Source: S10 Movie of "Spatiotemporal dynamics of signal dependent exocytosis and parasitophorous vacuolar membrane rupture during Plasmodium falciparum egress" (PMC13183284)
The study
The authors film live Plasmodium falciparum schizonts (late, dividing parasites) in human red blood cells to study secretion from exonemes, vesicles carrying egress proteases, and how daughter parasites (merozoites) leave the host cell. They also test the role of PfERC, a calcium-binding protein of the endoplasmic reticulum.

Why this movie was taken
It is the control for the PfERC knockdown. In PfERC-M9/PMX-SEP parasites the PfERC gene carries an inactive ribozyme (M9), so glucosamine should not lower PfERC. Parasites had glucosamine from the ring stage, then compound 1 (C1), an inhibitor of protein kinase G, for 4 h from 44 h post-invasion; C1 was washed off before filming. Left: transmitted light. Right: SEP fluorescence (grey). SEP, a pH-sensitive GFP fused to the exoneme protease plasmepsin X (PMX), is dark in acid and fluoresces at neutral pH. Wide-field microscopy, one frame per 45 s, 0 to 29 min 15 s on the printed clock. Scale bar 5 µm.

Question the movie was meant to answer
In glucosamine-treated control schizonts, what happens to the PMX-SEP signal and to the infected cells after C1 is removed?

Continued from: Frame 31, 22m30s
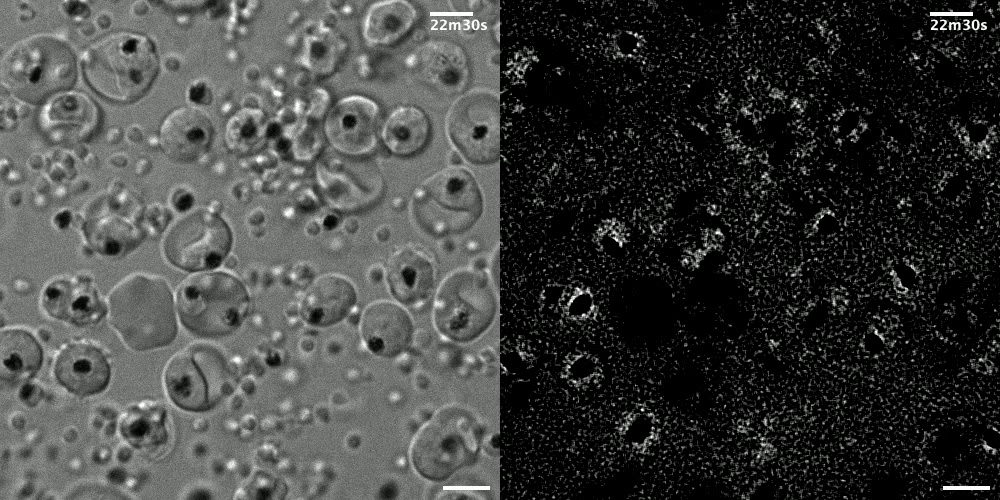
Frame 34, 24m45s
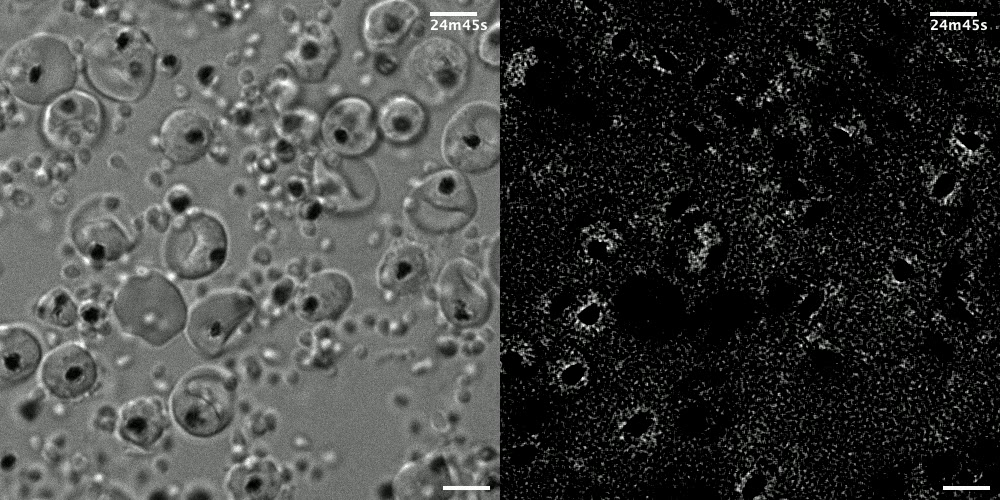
Egress continues one host at a time. The small granular schizont above centre opens by 23m15s: its round host is gone, merozoites spread among those already free, and its PMX-SEP disperses. The coarse bodies seen inside beforehand now make earlier vacuole breakdown more likely, though its smooth spell leaves the timing uncertain. In the doubly infected cell at the left, the partner with the larger pigment clump and brighter PMX-SEP opens by 24m00s, leaving merozoites around its pigment, while the dimmer partner remains a bounded body. Two parasites in one red cell thus leave at different times, so maturity rather than the host sets the moment. Right of centre, the contracted host that lost its PMX-SEP at 09m00s is still closed at 23m15s, and loose merozoites replace it by 24m00s. Fifteen minutes from reporter loss to opening is the longest delay so far.

The indented schizont's ring falls further by 23m15s, yet its host holds. Left of centre, the PMX-SEP patch changes little, while the inner boundary and host persist; after nearly ten minutes any exoneme discharge there has not led to rupture. The neighbouring two-pigment host, which lacks PMX-SEP, folds to a point without opening, probably a mechanical response in a cell carrying less mature parasites.

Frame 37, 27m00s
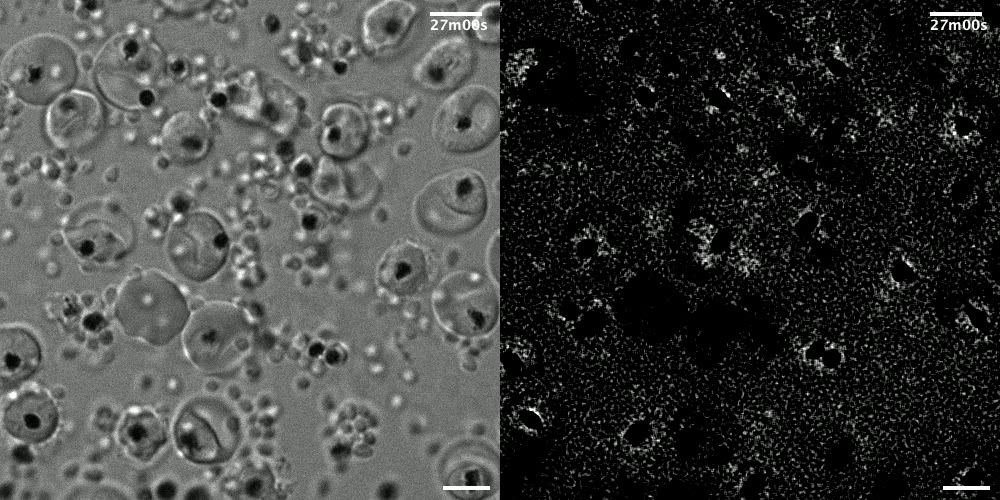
Egress keeps running one host at a time. A small round schizont right of centre is gone by 25m30s, leaving blurred bodies that resolve into a tight merozoite cluster by 26m15s. It was the large host that crenated at 10m30s and had waited as a compact sphere, almost without PMX-SEP, for about twelve minutes. Below it, the host that had been pinched and then rounded is still closed at 25m30s, becomes a granular cluster by 26m15s, then disperses. Near the upper edge, a third stays closed through 26m15s, but merozoites surround its pigment by 27m00s. Contracted, rounded hosts are thus repeatedly the ones that open.

PMX-SEP still rings a pair of bare pigment bodies near the second rupture, so some reporter probably remains with residual membrane or attached merozoites. A ring alone therefore does not identify an unreleased schizont. Around the freed pigment of the doubly infected cell, the ring fades by 25m30s to 26m15s.

Left of centre, the closed host keeps its PMX-SEP patch and inner boundary. A second patch now coincides with merozoites just outside it, so the signal spreading there is not leakage from the vacuole. The folded two-pigment host rounds up by 25m30s, confirming that its deformation was reversible, and it still lacks reporter.

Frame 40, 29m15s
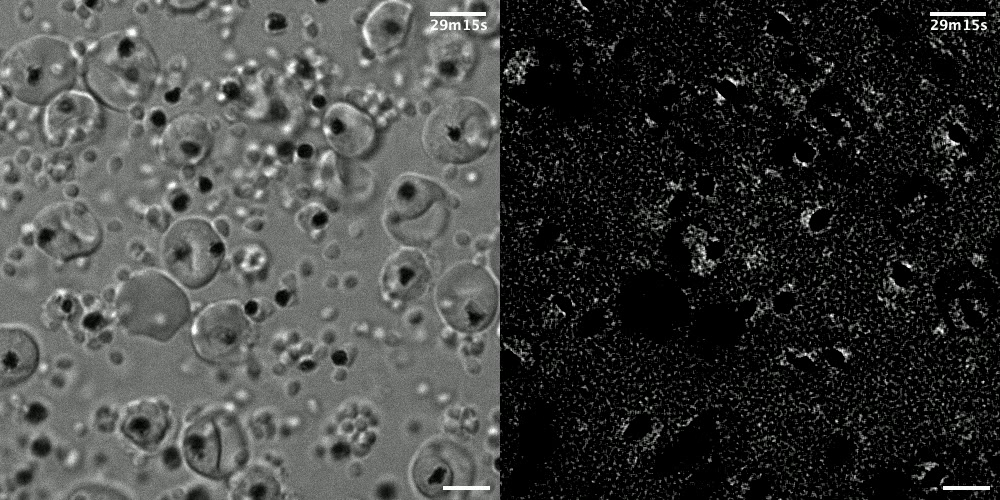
Egress is slowing as filming ends. A ringed schizont at the lower left, whose host had contracted by about 17m15s, stays closed through 27m45s, but by 28m30s its host is gone, leaving bare pigment and few loose bodies, and its PMX-SEP ring is lost; rupture is likely. In the upper right, a weakly labelled schizont turns coarsely granular from 28m30s. Its vacuole or host has probably broken, though focus also changed.

Left of centre, the closed host still holds its PMX-SEP patch, about fourteen minutes after it strengthened, without rupture. A second pigment clump appears inside by 28m30s, so it may hold two parasites, or the clump at its edge may be stuck on outside. The outer patch fades as the neighbouring merozoites shift.

With PfERC expected to be intact, many schizonts completed egress after C1 removal, asynchronously. PMX-SEP was lost at opening in some, and minutes earlier in others; a preceding exocytic rise is not cleanly resolved. Remaining closed hosts are mixed: large ones with little reporter are probably less mature, but the tapered and indented schizonts lost their PMX-SEP and the lobed one in the lower left keeps a weak ring, and all three stay closed.

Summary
Mature merozoites sit inside a vacuole within the red cell. From other work, protein kinase G raises calcium and triggers exonemes to release SUB1, after which the vacuolar membrane breaks, then the red cell membrane. C1 held the schizonts before this step.

After washout, every filmed cell stayed closed for several minutes, but many closed schizonts lost concentrated PMX-SEP in single 45 s steps at different times from about 05m15s. The schizont brightest at 00m00s fell to a quarter by 05m15s, turned granular and opened by 09m00s. Others lost signal with an inner edge still visible and opened 4 to 15 minutes later. Several hosts crenated or folded, contracted from about 7–9 µm to 5–6 µm across, and later opened. Openings clustered near 13m30s and 18m45s. In the doubly infected cell one partner left by 24m00s and the other did not. By 29m15s bare haemozoin and free merozoites were widespread, but some infected cells remained closed, including large, probably younger ones. Cells kept settling into view, so egress cannot be scored as a simple fraction.

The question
The movie largely answers it. Glucosamine-treated control schizonts escape after C1 removal: intact cells at 00m00s contrast with released merozoites at 09m45s, many more at 16m30s and abundant bare haemozoin at 29m15s. PMX-SEP surrounds the packed parasites of most schizonts in the first frames, then disperses either at opening (brightest late schizont, ring at 21m45s, gone by 22m30s) or minutes before it.

In the study's companion movies, C1-arrested schizonts stay near background, and most PfERC-knockdown schizonts show little ring signal early and remain closed at 29m15s. Display scaling may differ, but this fits exoneme discharge having begun here before filming. The rise itself is not cleanly shown: the best candidate, an indented schizont right of centre, brightens from 11m15s to 13m30s but also turns. Normal PfERC is expected from the inactive ribozyme, not measured here.

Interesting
1. PMX-SEP collapsed in closed hosts before release: 05m15s to 09m00s, 06m00s to 09m45s, 06m45s to 12m45s, 05m15s to 13m30s and 09m00s to 24m00s in five cells. In other work a sharp fall in a vacuolar reporter marks vacuole rupture about six minutes before release (PMC11731718). Here an inner edge often persisted, so leakage through a porated vacuole is an alternative. That the loss is real is fairly secure, because pigment stayed dark and signal did not fully return; its cause is not. Faster imaging with a vacuole-membrane marker would test this.

2. Contraction may be a step towards egress rather than a reaction to merozoites. The large host right of centre crenated at 10m30s, was a 5.4 µm sphere by 15m00s and opened by 25m30s; the one beside the first merozoites contracted by 13m30s and opened by 17m15s. Shrinkage of the red cell compartment before egress is known (PMC3564835). Confidence is moderate: the tapered host rounded up but had not opened by 29m15s, and other bends, such as the upper-left two-pigment host, simply reversed. Comparing host volume with and without C1, in cells free of merozoite contact, would test it.

3. Left of centre, a large closed host kept a PMX-SEP patch from about 15m00s to 29m15s, several times its level before 10m00s. Exoneme discharge may not always lead promptly to rupture, or the patch may be unquenched reporter in an immature parasite. Confidence is low, since the cell turned as it brightened. Combining PMX-SEP with a calcium sensor would help separate these.

